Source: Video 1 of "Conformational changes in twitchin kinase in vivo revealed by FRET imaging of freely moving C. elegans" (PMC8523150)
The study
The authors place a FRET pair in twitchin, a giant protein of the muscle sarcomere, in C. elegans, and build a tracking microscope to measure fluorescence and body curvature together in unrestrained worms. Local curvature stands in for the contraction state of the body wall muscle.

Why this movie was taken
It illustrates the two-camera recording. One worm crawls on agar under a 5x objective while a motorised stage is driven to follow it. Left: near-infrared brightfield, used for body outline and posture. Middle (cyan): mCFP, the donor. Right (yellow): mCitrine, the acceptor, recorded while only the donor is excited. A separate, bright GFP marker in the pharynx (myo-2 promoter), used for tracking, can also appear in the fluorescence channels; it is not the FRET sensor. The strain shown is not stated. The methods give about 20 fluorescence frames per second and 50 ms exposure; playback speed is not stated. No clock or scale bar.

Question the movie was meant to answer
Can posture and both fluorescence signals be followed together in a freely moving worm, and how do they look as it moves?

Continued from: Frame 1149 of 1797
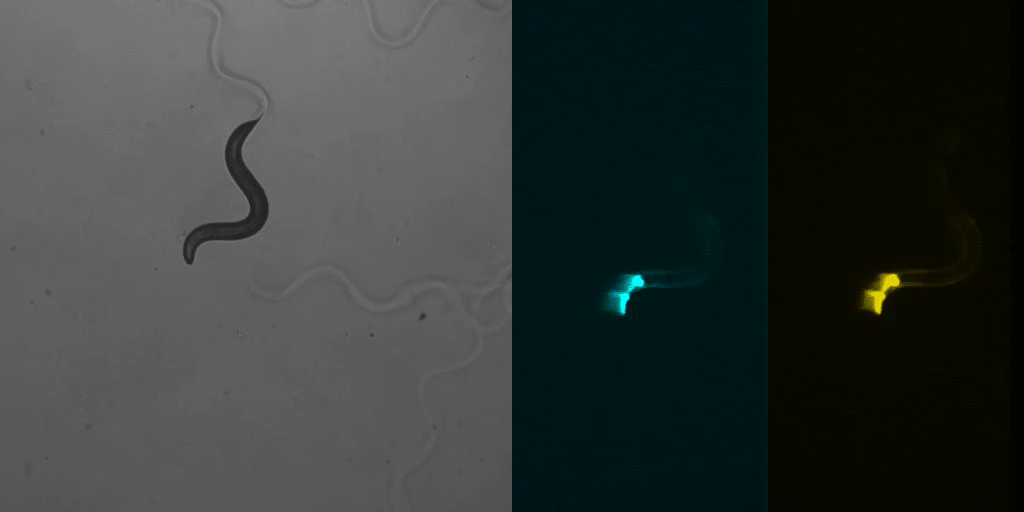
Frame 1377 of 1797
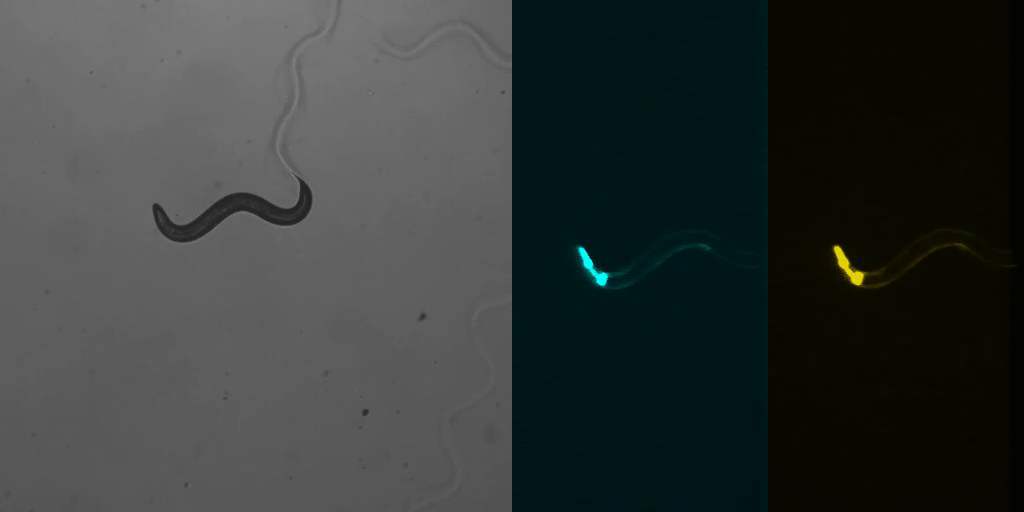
The worm keeps crawling forward, about three and a half cycles and nearly two body lengths along its path, but first undoes most of the crosswise steer I described last time. The head swings more deeply to the other side, by about 70 to 85 degrees against 45 to 50 for the return swings, and brings the worm to within about 30 degrees of its earlier heading. These bends are shallower and more closely spaced along the groove. The head then bends strongly again to the same side as the earlier deep swing, turning the body by about 140 degrees in a U that stays nearly fixed on the agar while the body slides through to the tail. With an ordinary counterbend behind it and the nose curving back toward the U's side, the heading has turned by roughly a right angle, without a reversal or closed loop.

Head motor circuits are probably biasing individual half-cycles while B-type drive carries each bend tailward.

The brighter patch lies outside the U, then inside the following bend, at the same body position in both mCFP and mCitrine, and is brighter when inside. Its place follows anatomy, while its brightness also follows bending. No opposite FRET change is evident by eye.

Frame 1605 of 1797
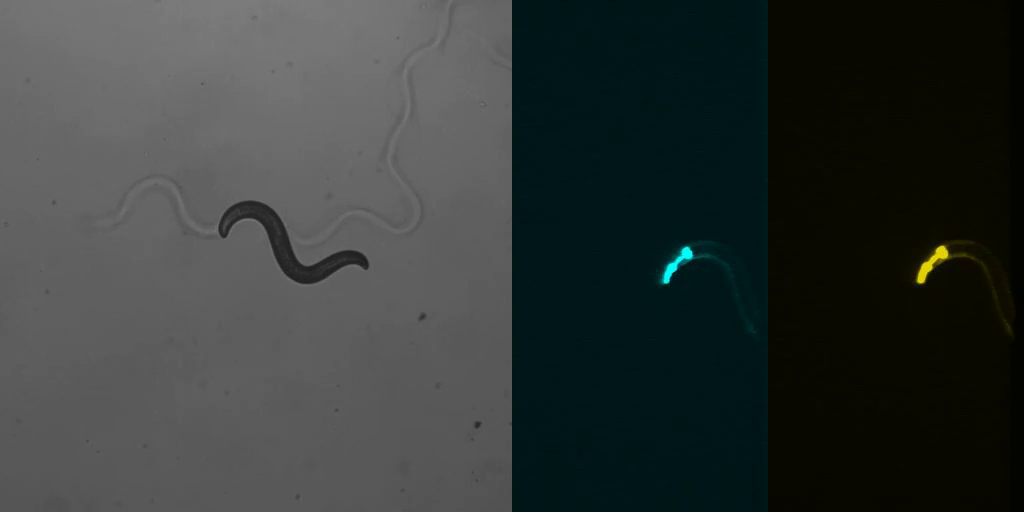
The worm crawls forward for roughly two more cycles, about one body length along its path, then reverses for the third time from about frame 1507. The forward bends pass into a fresh groove along the new heading, so the U bend did turn its course. It then backs away from the groove's end, leaving about three quarters of a body length of empty track ahead of the nose. The rear arch stays nearly fixed on the agar as the body slides backward through it, reaching the neck about 38 frames later. That half-cycle fits a backward period near 75 frames, close to the 72 of the long reversal and again slower than forward crawling.

The tail bends off the old groove, by about two body widths or more, and the rear half now lies on a new path, strengthening the case for active posterior bending, probably under A-type drive. The trigger is not visible. The nose curls toward the inside of the neck arch, but no omega loop has formed.

Stage steps blur the bands briefly and repeatedly. Between them, the same anterior band looks brighter in mCFP and mCitrine whether inside or outside a bend, a fixed difference that favours anatomy or tilt, while each band also brightens on the inside of bends. No opposite FRET change is evident.

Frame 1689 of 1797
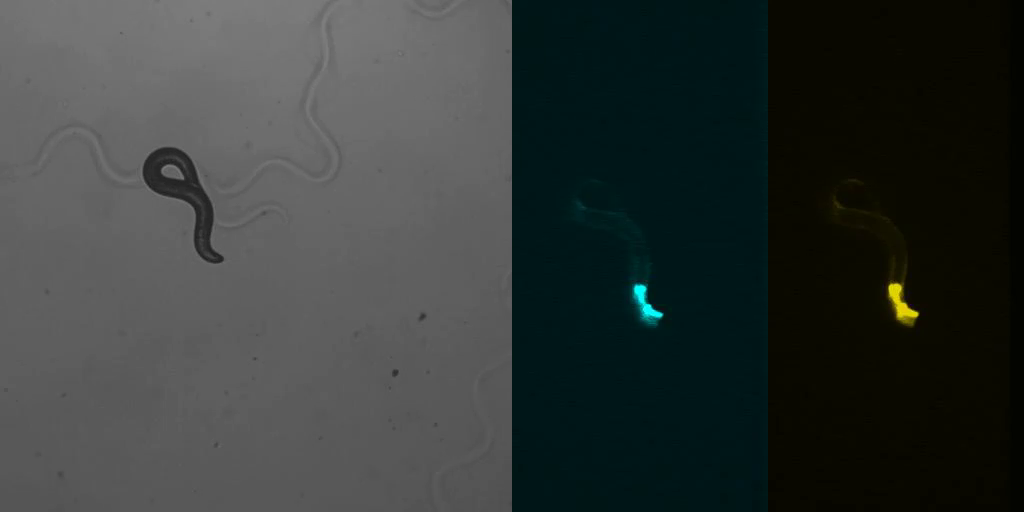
The worm ends its third reversal with another omega turn. The nose curl I saw last time deepens into a tight hook, and within about 28 frames the body closes into a loop. The tail then draws up its groove, leaving an empty spur, so forward movement has resumed. The head slides along the rear body and past the tail, while the loop stays beside the old groove's end and shifts from neck to rear half. A counterbend already follows it, and the nose now leans the other way, so alternating head swings have restarted. The front half points well past a right angle, roughly 110 to 130 degrees, from the earlier forward track, although the exit is unfinished.

Strong one-sided head and neck contraction probably gives way to B-type forward drive. All three omegas bend toward the same side of the body, consistent with ventral bias. The loop's inner band is again brighter in both mCFP and mCitrine, as it was on this side before the turn; shortening probably adds to that fixed difference, but a rise shared by donor and acceptor need not report twitchin strain. A stage step finally smears the signals.

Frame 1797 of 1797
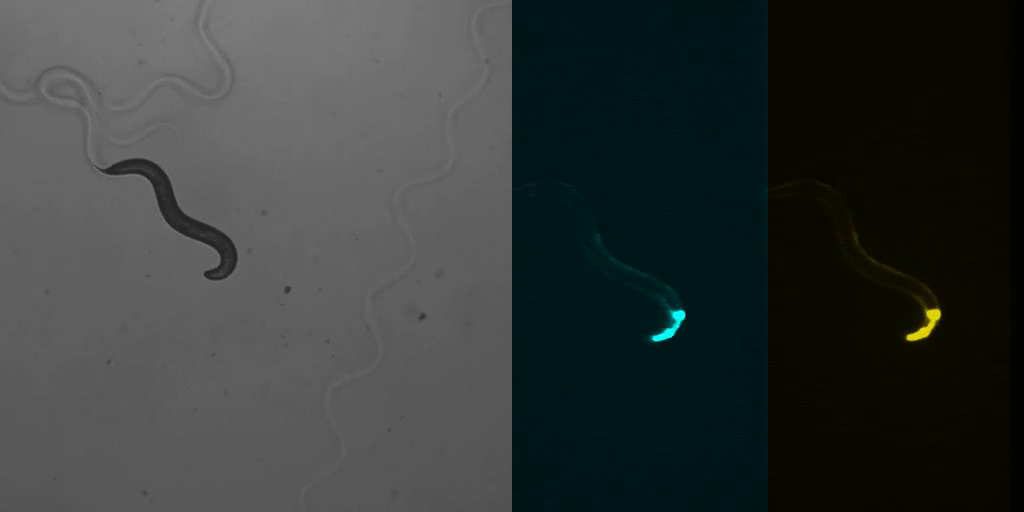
The worm completes the third omega turn and crawls away forward. The loop stays fixed on the agar while the rear body slides through and uncurls, leaving a closed teardrop groove behind the tail. Head swings alternate again and each passes backward as a bend: the deep first swing, toward the omega's inside, reaches the tail. Similar postures return after roughly 60 frames, close to forward crawling earlier, and the new heading lies about 145 degrees from the track before the reversal. The last swing hooks the nose sharply to the side opposite the omega's inside, so head muscle can bend deeply either way without a reversal. B-type drive probably sustains the wave while head circuits bias this half-cycle.

Stage steps smear both channels only briefly, in isolated exposures with sharp frames between. In those, the brighter patch lies on the same side and body position in mCFP and mCitrine, outside one bend and later inside another, and is brighter when inside. Its place is anatomical, while the bend-linked rise is shared by both channels, as crowding in shortened muscle would give. The movie therefore shows posture and both signals can be followed together, with short interruptions, but not that twitchin FRET follows curvature.

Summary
The worm crawls by shortening body wall muscle on one side while the opposite side lengthens. These bends pass along the body and push against the groove in the agar. Twitchin, anchored in the muscle A-bands, should therefore meet repeated strain.

Forward bends run from head to tail (frames 1–93). The worm reverses from about frame 130, sending bends toward the head, then makes an omega turn and leaves on a new heading (289–361). Forward crawling follows, with a period of 63 to 66 frames and one deep head swing (361–737). A second reversal (from about 750) covers about one and a quarter body lengths, with a slower period near 72 frames, and ends in another omega turn (by 1021). Biased head swings then steer the worm without reversal (1149–1377). A third reversal (from about 1507) leads to a third omega turn (1689) and forward exit (1797). B-type motor neurons probably drive forward crawling and A-type the reversals, as known from other work (PMC5780044). If each movie frame is one exposure, the recording lasts about 90 seconds.

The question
Partly. Posture can be followed throughout, including reversals and closed omega loops, because the worm stays in the brightfield view. Both mCFP and mCitrine are recorded alongside it, and paired muscle bands are resolved in most frames (201, 733, 1797), dim beside the pharyngeal GFP marker. Coverage is interrupted: stage steps, spaced in multiples of about 18 frames, smear about one exposure in eight or nine (93, 737, 1021), and the rear body often leaves the fluorescence view (201). As the worm moves, each muscle band brightens when it lies on the inside of a bend, and mCFP and mCitrine rise together. In the brighter band, a rough ratio of the displayed signals shows no curvature-linked change above about 10%. The compressed display cannot exclude a smaller one, so the movie demonstrates simultaneous recording but neither shows nor excludes FRET following curvature.

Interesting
1. All three reversals end in omega turns that bend toward the same side and turn the heading by about 145 to 165 degrees. In other work, omega turns are ventral (PMC5030097) and follow longer reversals (PMC3614513), and short-wavelength light evokes reversals through LITE-1 (PMC7755287). I am confident of the sequence and of the shared side, but not that it is ventral, and unsure of the trigger. Test: mark the vulva, vary light dose, and compare *lite-1* mutants.

2. The tail leaves its old groove during reversals (197, 1021, 1605), by up to about two body widths or more, though it largely re-enters it at 793. The backward rhythm in the two longer reversals is also slower than the forward one. Posterior muscle may generate backward bends actively rather than follow the agar, which fits A-type neurons acting as oscillators (PMC5780044). I am moderately confident, since body mechanics could also divert the tail. Test: image muscle calcium while silencing posterior A-type neurons.

3. Muscle brightness has two parts. One band, with a patch just behind midbody, is brighter at all phases, which suggests anatomy, tilt or autofluorescence. On top of this, peak brightness rises by roughly 40% on the inside of bends, in both channels and on both sides, as crowding or thickening in shortened muscle would give. I am fairly confident of both parts, less so of crowding, because focus could sharpen the inner band. Test: repeat with sensor-free and single-fluorophore worms, and locate the patch by confocal microscopy.

